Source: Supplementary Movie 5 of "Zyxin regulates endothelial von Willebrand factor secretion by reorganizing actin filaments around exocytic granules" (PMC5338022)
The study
The authors stimulate cultured human umbilical vein endothelial cells (HUVECs) and study how Weibel–Palade bodies (WPBs), the secretory granules that store VWF, release their cargo, and what cortical actin and focal adhesion proteins do in this.

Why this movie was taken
It is a close-up of an individual WPB in a live HUVEC stimulated with forskolin (raises cAMP), with no knockdown stated. It repeats, with a second marker pair, observations made with another pair. mCherry-Lifeact (magenta) labels actin filaments; GFP-VWF (green) labels the granule cargo. Left panel: Lifeact alone in grey; middle: VWF alone in grey; right: merge. Imaging is high-NA TIRF-SIM, a super-resolution method (about 84 nm) that shows only the zone close to the plasma membrane at the coverslip. 49 frames, 3 s apart; printed clock 00:00 to 02:24 (min:s). In general the authors began imaging 5 min after stimulation. Scale bar 0.5 µm.

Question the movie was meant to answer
How do the granule and the actin filaments near it behave over time in a stimulated cell?

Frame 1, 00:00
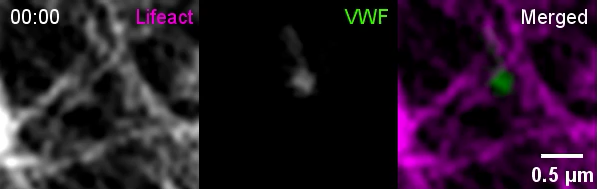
The HUVEC holds this Weibel–Palade body (WPB) against its cortical actin, with the cargo apparently still packed inside. WPBs are typically cigar-shaped because VWF multimers are stored as tightly coiled parallel tubules, and on fusion with the plasma membrane the VWF unfurls into strings that capture platelets. Forskolin raises cAMP, which in other work drives this release through PKA and Epac signalling and the Rab27a- and Rab3-linked machinery. Cortical actin could play several parts: a barrier, an anchor, a track that positions the granule, or a contractile scaffold that squeezes VWF out after fusion. The movie asks which filaments meet the granule, and when.

At the start, GFP-VWF forms a compact head about 0.3 µm wide with a fainter tail, together nearly 1 µm long. Because TIRF favours material near the coverslip, the granule is probably tilted, its head closest to the membrane. Lifeact shows a mesh of thin filaments and thicker bundles with open gaps; the head lies among filaments inside a triangle of bundles, and the tail follows actin strands. A much denser actin structure at the edge may be a stress fibre or its adhesion-anchored end. No actin ring or coat surrounds the granule, and no VWF has spread out, so fusion is not evident.

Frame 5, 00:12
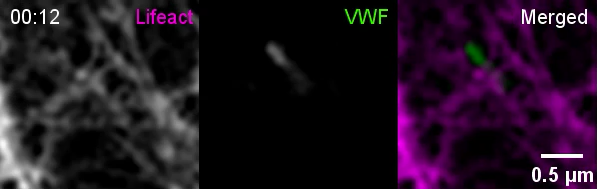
The WPB rocks and turns against the cortex while keeping its cargo. The whole granule dims at 00:03 and by 00:06 has turned about 40°, its faint tail swinging round while the head shifts little. The former tail is now the brighter end, and it stays so to 00:12 while the former head fades. The VWF remains a rod 0.7–0.8 µm long, so the granule has probably swung both sideways and in depth, lifting one end and lowering the other. This revises my earlier reading: the head was only the end nearest the coverslip at that moment. Recovery after the dimming argues against release, and the rod neither rounds up nor spreads, as WPBs typically do after fusion.

The cortical actin remodels within seconds: the lower bundle of the triangle breaks up, a wider gap opens there, and other bundles persist while shifting. The rod now crosses an actin junction near its middle. These filaments could act as a loose tether or pivot, with myosin or thermal motion rocking the granule, but overlap alone does not show attachment. No actin coat has formed.

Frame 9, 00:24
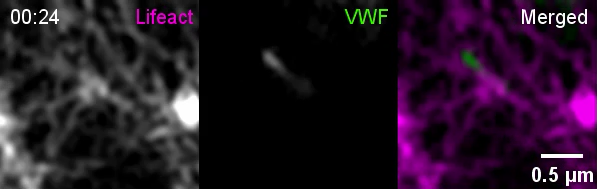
The endothelial cell releases VWF from another WPB just outside this close-up, while the WPB followed here keeps its cargo. A VWF-positive structure appears at the field edge only at 00:15, and from 00:21–00:24 a faint, grainy VWF haze begins to show in the same corner. The authors' wider view of this cell explains the haze: a neighbouring rod rounds up at 00:18 and bursts into a VWF cloud over 1 µm wide at 00:21, with no clear actin ring beforehand. The cell is therefore already secreting here.

The followed WPB stays a narrow rod with the same end brighter. Its dimmer end nearly vanishes at 00:15 and returns by 00:18, so it is probably still rocking in depth. The actin junction beside its lower half persists and looks denser by 00:24, consistent with a tether but not proof.

Roughly 1 µm from the dimmer end, Lifeact thickens around a small dark opening at the end of a bundle, forms a near-complete ring by 00:21, and by 00:24 is a solid, intense mass. Such speed suggests local polymerisation, possibly with contraction. In other secretory cells, actin coats fused granules this way, but no VWF appears at this site, so a podosome-like or endocytic structure is equally possible.

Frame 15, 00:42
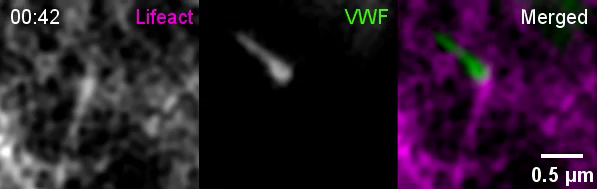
The WPB breaks out of its gentle rocking and makes a large jump against the cortex. Until 00:33 it is still a slim rod beside the actin junction. That junction thins and disperses as, between 00:33 and 00:36, the granule shifts by about half its length or more and swings more upright. One end is now a bright, swollen head trailing a thin tail. By 00:42 it has swung back diagonally, its head meeting the tip of a newly visible straight actin bundle. This order fits the loss of a tether followed by recapture, perhaps with myosin pulling, but 3 s sampling cannot prove it.

The brighter head may mean that this end sits closer to the membrane, or that early fusion has raised the luminal pH and brightened acid-quenched GFP. The retained tail, continued mobility and lack of an actin coat leave fusion unproven.

The VWF haze from the neighbouring release spreads into the corner of the field by 00:30 and lingers there, well apart from this granule. The neighbouring dense actin mass disassembles by 00:36, and a small VWF-free ring appears nearby only at 00:39. The dense bundle on the opposite edge of the field persists, so it could still be a stress fibre.

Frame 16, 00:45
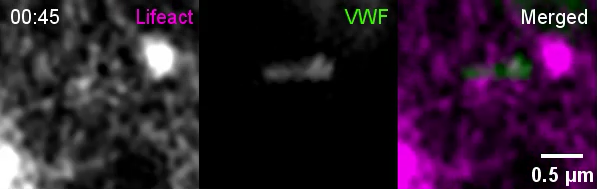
A dense actin focus appears just ahead of the WPB as the granule lets go of its last actin contact and moves. Within 3 s a compact Lifeact mass about 0.35 µm wide lies where there was only thin mesh, while the straight bundle that met the granule's head disperses. The endothelial cell may have polymerised it on the spot, or the mass may have come down into the thin zone near the membrane. The rod travels about 0.5 µm toward the new focus and turns, so its leading end now lies 0.1–0.2 µm from the mass. The granule may be pulled there by filaments or myosin, but it may also have drifted once released, and the focus could be an unrelated podosome-like or endocytic patch. It contains no VWF and does not coat the granule.

The VWF stays a rod of nearly unchanged length but is dimmer and ragged, probably because it has lifted from the membrane or moved during the exposure. The loss of the bright, swollen head weakens my suggestion of early fusion and favours a change in depth.

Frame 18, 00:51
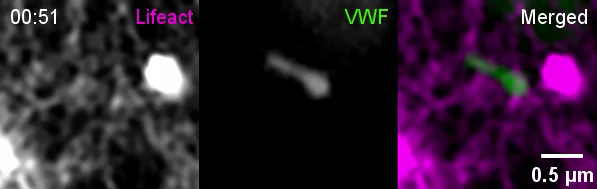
The WPB settles beside the dense actin focus while the endothelial cell keeps building that focus. By 00:48 the granule has pivoted about its middle by roughly 30°, and it then barely moves to 00:51, a pause after its large jumps. Its VWF is again a smooth rod about 0.8 µm long with a swollen, brighter head, supporting the idea that motion blurred the ragged profile at 00:45. The head overlaps modest cortical actin, which may have recaptured it, though a brief pause does not prove a tether.

The actin focus expands to about 0.45 by 0.5 µm, and by 00:51 its centre has shifted nearly level with the head. Continued polymerisation, with turnover favouring one side, could explain both changes. A gap of 0.15–0.2 µm remains, so the cell is building actin beside the granule rather than around it. The focus contains no VWF, and the retained tail gives no sign of cargo release. The returning head fits repeated tilting better than fusion.

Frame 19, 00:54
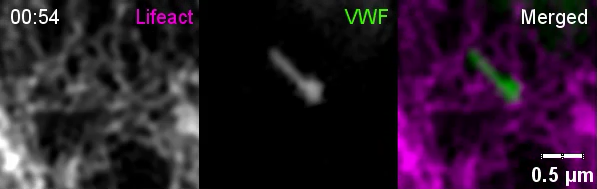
The endothelial cell loses the dense actin focus beside the WPB within a single 3 s interval, and the granule stays intact. A mass about 0.5 µm wide at 00:51 has given way to ordinary mesh, which fits rapid severing and depolymerisation, or the structure leaving the thin zone near the membrane. A dimmer actin mass now lies about 0.6 µm away, farther from the granule; it could be the same structure moving or a separate assembly. A lifetime of roughly 6–12 s argues against my podosome suggestion, since podosomes usually last minutes, and favours a transient or mobile actin patch.

The WPB turns by only about 15° and its head shifts by roughly 0.1 µm, so losing the focus neither frees it nor drags it along. Its VWF remains a straight rod with the same swollen head, and no coat forms. The surrounding cortex forms a fine mesh with larger gaps below the granule; its overall brightening may partly reflect display scaling. Filaments beneath the granule could still hold it, though overlap cannot show this.

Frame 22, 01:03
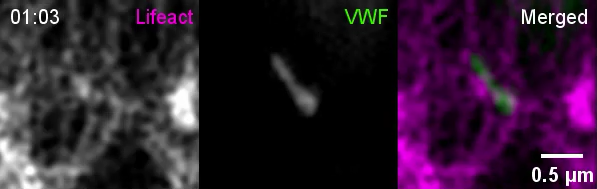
The WPB swivels on the cortex as though its thin end were pinned, and keeps its VWF. From 00:54 to 01:00 the swollen head swings about 0.2 µm while the thin end moves less than 0.1 µm; by 01:03 the head has swung roughly halfway back. This back-and-forth fits an off-centre tether, probably cortical filaments at the thin end, with thermal motion or myosin moving the freer head. A small actin patch, first an arc at 00:57, persists beside the shaft, but it neither wraps the granule nor clearly moves with it.

The endothelial cell also rebuilds the dense actin mass, which becomes large and intense 0.8–0.9 µm from the head by 01:03. A slender actin streak appears only at 01:00. If this mass is the earlier focus displaced, my 6–12 s lifetime was too short. Its growth has no obvious effect on the granule. The VWF dims modestly, but its unchanged length and shape favour lifting or bleaching over release.

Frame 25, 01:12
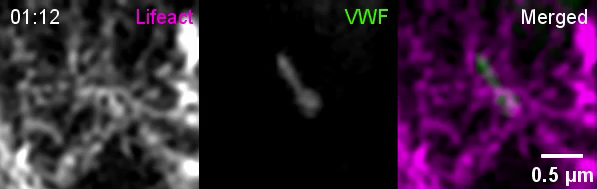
The WPB comes almost to rest while the endothelial cell gathers cortical filaments at its swollen head. From 01:03 to 01:06 the granule turns about 10°, and by 01:09–01:12 both ends move less than about 0.1 µm per frame. Meanwhile Lifeact strands condense into a branched junction under and beside the head. By 01:12 an arched bundle with short prongs overlaps it, and longer strands lead from there toward the dense actin at the field edge and across the gap below. The head slows as this network forms, so filaments may now hold that end too, which would shift my pinned-thin-end picture; overlap in projection cannot prove it.

The VWF head looks rounder by 01:12, but the tail persists and nothing spreads, so tilting remains as likely as early fusion. The partial actin arch is not a closed coat. The edge mass shrinks and breaks into foci while another large mass appears farther along by 01:09, suggesting rapid turnover.

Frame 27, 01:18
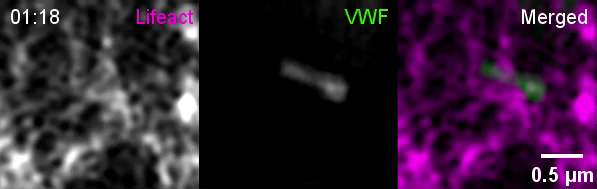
The WPB breaks its pause with a sudden swing, its cargo still packed inside. It is almost still until 01:15. Within the next 3 s it turns by nearly 40°, its swollen head moving about 0.3 µm toward the dense actin at the field edge and its thin end about 0.2 µm in the opposing sense. The turning point lies along the shaft, nearer the thin end, so any tether is probably off-centre rather than at the tip.

The cortical junction rearranges first: at 01:15 its arch has opened into a branched strand along one flank of the head. By 01:18 these strands have merged into a broader band that crosses the shaft, leaving the head over sparser mesh. Local filament release, or myosin pulling, could explain the swing, but so could thermal motion. The head's escape weakens my suggestion that the junction held it.

The head looks rounder at 01:15 but ragged and elongated by 01:18, probably blurred by movement. The persistent rod, with no spread VWF or closed actin coat, argues against release.

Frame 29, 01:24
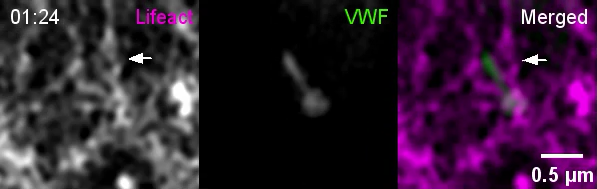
The WPB swings back onto a cortical actin strand and then holds still, keeping its cargo. Between 01:18 and 01:21 it reverses the previous turn by about 40°. Its swollen head moves about 0.3 µm and its thin end about 0.2 µm the opposite way, so it again pivots along the shaft, nearer the thin end. This repeat supports an off-centre tether, though free tumbling could look similar. By 01:24 it has barely moved.

Around the resting head, patchy actin at 01:21 aligns by 01:24 into a more continuous strand. This strand, marked by the authors' arrow, runs beside the shaft and converges on the head. The head arrived before the strand was clear, so filaments may be capturing or stabilising it there; overlap cannot prove attachment.

VWF now forms a smooth, round head about 0.3 µm wide on a narrow stem, which supports motion blur at 01:18. Such a head could reflect early fusion or tilt, but the VWF does not brighten or spread, and no closed actin coat forms.

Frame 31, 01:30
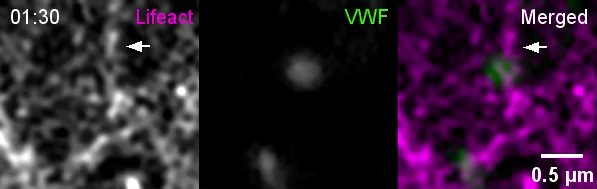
The WPB abruptly loses its rod shape and rounds up, the strongest hint of fusion so far. At 01:27 it is still a stem and head, turned about 20° with the head swung roughly 0.2 µm. By 01:30 the VWF forms one soft, round body about 0.45 µm wide, centred near the former shaft. In other work, fusion neutralises the lumen and VWF tubules lose their packing, so the granule rounds. However, the VWF does not clearly brighten or spread outward, and a granule tipped on end and blurred by motion could look similar. If the body stays round, fusion becomes likelier.

The arrowed actin strand persists and by 01:30 its forked lower part overlaps one flank of the VWF, while a denser patch lies beyond it. These filaments could anchor the granule, but they form no closed coat. A second, elongated VWF structure appears more than 1 µm away beside a thickening bundle, probably another WPB entering the membrane zone.

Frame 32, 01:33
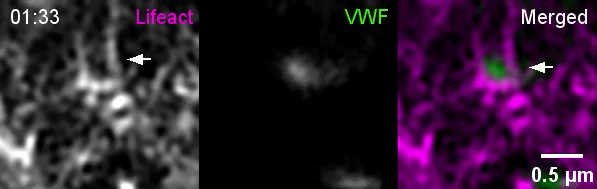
The endothelial cell assembles an actin frame along three sides of the WPB, the closest it has come to enclosing the granule. The arrowed strand straightens along one flank, a second parallel strand runs about 0.4 µm away on the other, and a thick cross-band joins them below, with the main VWF body sitting in the U. Recruitment and bundling of existing filaments, probably with new polymerisation, could build this within 3 s. It might anchor the granule or prepare to squeeze it, but one side stays open and force cannot be seen.

The VWF has not gone back to a rod: it is a compact, slightly elongated body whose peak is about a third brighter than at 01:30. A faint plume now reaches roughly 0.5 µm past the arrowed strand and is brighter than the old haze from the neighbouring release. Brightening plus a plume fits a narrow fusion pore leaking VWF, and makes brief tipping of an intact rod less likely, but no membrane or pore marker can confirm it.

The patch below has become a dense ring around a dark opening, without VWF. The second VWF structure has either moved about 1 µm or been replaced by another WPB.

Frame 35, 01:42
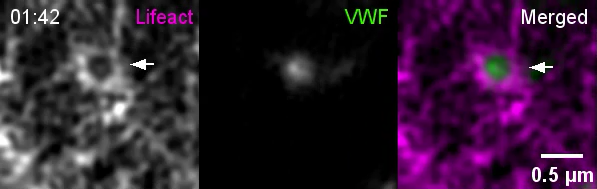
The endothelial cell closes the actin frame into a ring around the rounded WPB, making fusion the best reading so far. By 01:36 the U has become a near-continuous ring about 0.5 µm across, thickest along its lower side and one flank, with the VWF in its dark centre. It persists to 01:42, becoming dimmer and more even. VWF rounded at 01:30, before the ring closed, and it stays compact and nearly still. Its peak rises by about a fifth between 01:33 and 01:36, to more than half as much again as at 01:30, and then holds. In other work, a WPB rod collapses to a spheroid within a fraction of a second of pore opening, and the fused granule can retain its VWF as a gel [PMC4169479]. The granule has therefore probably fused through a narrow pore, though no membrane marker shows this.

In other work, actin and myosin II assemble on fused WPBs and help expel VWF, and forskolin with IBMX recruits such rings strongly [PMC6166140]. Here the ring could be a slice through such a coat, built by new polymerisation and rearranged cortical filaments. It has not clearly contracted. The faint plume persists outside the ring, consistent with leaking VWF, but it does not clearly grow, so bulk expulsion has not begun.

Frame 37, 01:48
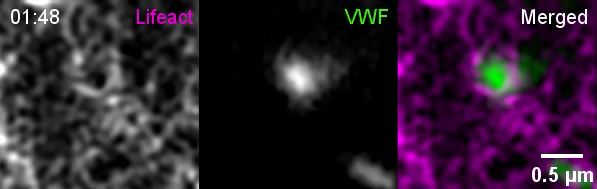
The WPB begins its bulk release of VWF. The ring still surrounds a round, unchanged VWF body at 01:45, with a dense actin thickening on one flank. By 01:48 the VWF signal has more than doubled, the core is far brighter and slightly elongated, and its diffuse margin reaches across the ring and joins a stronger plume. A pore opening or widening would let VWF swell and spill into the cleft at the coverslip, where TIRF shows it strongly; neutralisation of acid-quenched GFP could add to the jump. In the authors' recording of GFP-VWF with a luminal mCherry cargo, both labels jump together at the burst. mCherry is barely quenched by acid, which favours cargo reaching the coverslip. A second, rod-shaped WPB enters the membrane zone here, but in the wider view other VWF structures show no matching jump, so a focus shift is unlikely.

Meanwhile the ring thins into a lower arc and one flank strand, around a dark opening perhaps 0.2 µm wide, down from about 0.3 µm. This could be contraction, or partial disassembly. If the rounding at 01:30 marked first fusion, the ring formed on an already fused granule and this is a later step; that order is likely but not proven.

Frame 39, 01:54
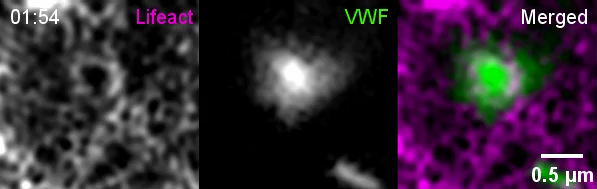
The WPB is now almost certainly expelling VWF, and the endothelial cell keeps an actin ring around the release site as it does so. The VWF cloud widens from roughly 0.9 to 1.2 µm, first extending the side plume and a lower lobe by 01:51, then reaching every side by 01:54. Its total signal more than doubles over these 6 s. A single step of luminal neutralisation would not keep rising like this, so VWF is probably still moving from deeper in the granule into the thin zone at the coverslip. A bright core stays inside the ring, so much of the cargo remains there. The cloud passes well beyond the ring, as expected if VWF hydrates, unfurls and spreads outside the cell, in the cleft above the coverslip. The neighbouring WPB stays a compact rod of similar brightness, which argues against a focus shift.

The ring's opening becomes a gapped oval by 01:51, then a rounder, nearly continuous ring about 0.5 µm across with a 0.3 µm opening. This re-widening weakens my suggestion of contraction at 01:48. Actomyosin may still squeeze the granule above this optical slice, or the ring may brace a widening pore against swelling cargo; neither force is visible.

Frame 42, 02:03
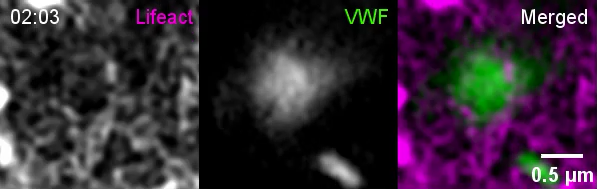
The WPB's packed cargo spreads out into the cloud, and the endothelial cell takes its actin ring apart as this happens. The bright VWF core fades steadily from 01:54, while actin at 01:57 still arches over one side and a flank. By 02:03 the core has softened into a cloud about 1.3 µm across that is still brightest at its centre. Total VWF near the coverslip rises a little to 01:57–02:00 and then falls only slightly, so the core fades mainly because VWF redistributes rather than being lost. The neighbouring WPB stays compact and bright, so bleaching or defocus is unlikely. The cargo has probably unfurled into the cleft beneath the cell, where long VWF multimers would disperse slowly.

The ring breaks into crossing flank strands by 02:00 and a single short actin rod by 02:03, leaving sparse mesh under the cloud. It therefore lasted about 20 s, outliving the onset of release, and in other work actin rings on WPBs also last about 20 s [PMC13200706]. This order fits a transient scaffold that helps expel VWF and is then severed and depolymerised. However, the ring opens rather than closing to a point, so squeezing remains a guess. The fused membrane itself is unlabelled, so its fate is unknown.

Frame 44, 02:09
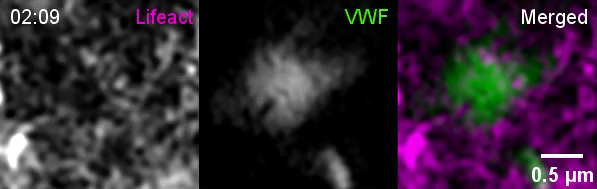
The WPB's expelled VWF now lingers beneath the endothelial cell, which has restored an ordinary cortical mesh at the release site. The cloud dims a little, its main body stays about 1.2 µm wide and it keeps its side plume, so the fast spreading is over. A faint VWF fringe has extended on the side opposite the plume by 02:09, so a little material still creeps outward. The cloud's interior becomes streaky and its margin frayed, with a dark notch on one side that stays in place from 02:06 to 02:09. Freely diffusing protein would be expected to clear within seconds, so the VWF is probably a tangle of long multimers, slowed by the narrow cleft or stuck to the surface. The notch might mark a spot where the cell presses close to the coverslip.

The last actin rod is gone by 02:06; only thin strands and small patches come and go, and no ring re-forms, supporting a scaffold limited to the release period. A dense actin mass regrows about 1 µm away, without VWF. The neighbouring WPB pivots and dims but stays a rod, so it has not visibly released its cargo.

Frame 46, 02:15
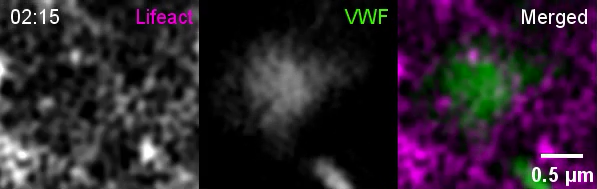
The WPB's expelled VWF keeps loosening slowly beneath the endothelial cell, with no sign of retrieval or rapid clearance. The cloud dims slightly and its centre evens out, while a faint lower lobe reaches a little farther toward the neighbouring WPB and the side plume persists. Slow creep of tangled multimers through the cleft fits this better than free diffusion, although bleaching may add to the dimming. The dark notch shrinks by 02:12 and is only a faint streak by 02:15, which weakens my idea of a fixed close contact; shifting VWF strands may explain it.

Curved actin strands cross the release site at 02:12 but have gone by 02:15, so this is ordinary cortical turnover rather than a new ring. The distant actin mass splits into foci and dims. The neighbouring WPB brightens again while remaining a rod, probably by tilting back toward the membrane. A compact actin patch grows about 0.3 µm from it without coating it, so it need not herald release.

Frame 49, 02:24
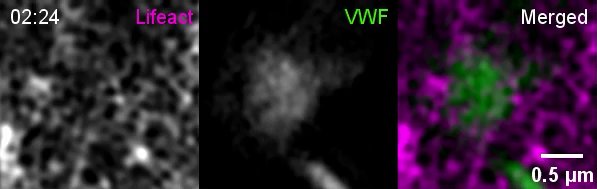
The VWF expelled by the WPB stays under the endothelial cell to the end of the movie, about 35 s after it began spreading. The cloud becomes grainier but remains about 1.2 µm wide. It dims by about 15% from 02:15, leaving roughly 60% of the signal it had at 02:00. The neighbouring WPB has dimmed much less since 02:00, so bleaching probably does not explain all of this and some VWF may be drifting away or leaving the thin zone. This still fits a trapped multimer tangle that loosens slowly, with no platelet-binding strings resolved and no sign of internalisation. The side plume fades, while the lower lobe persists without advancing, which weakens my suggestion of creep toward the neighbouring WPB.

The cortex keeps turning over without building another ring. At 02:18 thin, aligned filaments run along one flank of the cloud, and within 3 s they break up. A patch then grows on the opposite flank by 02:24.

The neighbouring WPB stays a rod; by 02:24 it turns roughly 10° and its visible tip moves about 0.1 µm toward the cloud. The compact actin patch beside it lasts at least 9 s without coating it. So actin close to a granule is common here, but in this close-up only the ring coincided with release; one granule cannot show that the ring drove expulsion.

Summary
The endothelial cell stores VWF as a packed rod in the WPB and holds it in a cortical actin mesh that remodels within seconds. From 00:00 to 01:24 the granule rocks, jumps and pivots but stays a rod, probably loosely and off-centre tethered. At 00:18–00:21 a neighbouring WPB just outside the close-up rounds and bursts, as the authors' wider view shows, and its VWF haze reaches the field corner. Dense, VWF-free actin masses form and vanish nearby (around 00:24 and 00:45–00:51) while the followed granule keeps its cargo. At 01:24 a strand aligns beside it. The VWF rounds up at 01:30 and brightens by more than half by 01:36, as a faint plume appears; a three-sided actin frame forms by 01:33 and a ring about 0.5 µm across by 01:36–01:42. At 01:48 the VWF signal abruptly more than doubles and spreads past the ring, then keeps rising until about 01:57–02:00, as expected if cargo pours into the cleft at the coverslip. By 01:54 the cloud is about 1.2 µm wide inside and outside the ring. The core spreads out and the ring breaks up by 02:03, leaving mesh. The VWF cloud lingers to 02:24, losing about 40% of its signal, probably as tangled multimers trapped beneath the cell.

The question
Partly answered. The granule moves on a changing mesh, rounds up, becomes framed by actin, and then releases its VWF. Strands align at 01:24, form a U at 01:33 and a ring at 01:36–01:42; bulk release starts at 01:48, and the ring is gone by 02:03, after about 20 s. Much of the frame seems to come from rearranged cortical filaments, though new polymerisation is likely too. Rounding before the ring suggests that the granule fused first, through a narrow pore, and that the ring formed on a fused granule still holding VWF. No membrane or pore marker is present, so this order is likely rather than shown. The ring fits a local scaffold that aids expulsion. It did not close to a point, so squeezing is not shown, and swelling of hydrated VWF could also drive release. One granule cannot establish cause.

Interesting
First, the VWF rounds about 18 s before its bulk release. In other work WPB rods collapse within a fraction of a second of pore opening, and fused granules can retain VWF as a gel [PMC4169479], so a narrow pore that later widens is the best explanation. The authors' recording of GFP-VWF with a luminal mCherry cargo also shows rounding long before the burst. Confidence is moderate. A pH-sensitive luminal reporter (P-selectin–pHluorin) with an extracellular dye and faster imaging would time pore opening.

Second, the neighbouring WPB in the wider view bursts within 3–6 s of its rod stage, with no clear actin ring. A ring may therefore serve granules that stall after fusion rather than every release. Confidence is low, with one granule of each kind. Comparing delay from rounding to burst in many ringed and ringless events, with and without myosin II inhibition, would test this.

Third, the granule repeatedly pivots about a point nearer its thin end (01:15–01:21), suggesting an off-centre tether. Confidence is low, since free tumbling in depth looks similar. In other work MyRIP restricts WPB movement through its actin binding [PMC4760305], so three-dimensional tracking with MyRIP mutants or mild latrunculin would be a direct test.

Fourth, dense VWF-free actin foci appear and vanish within seconds beside the granule. They could be endocytic patches, actin comets or coats on other fused compartments. I am confident they exist but not of their identity. Clathrin, cortactin and membrane markers, an Arp2/3 inhibitor, and unstimulated cells would separate these.

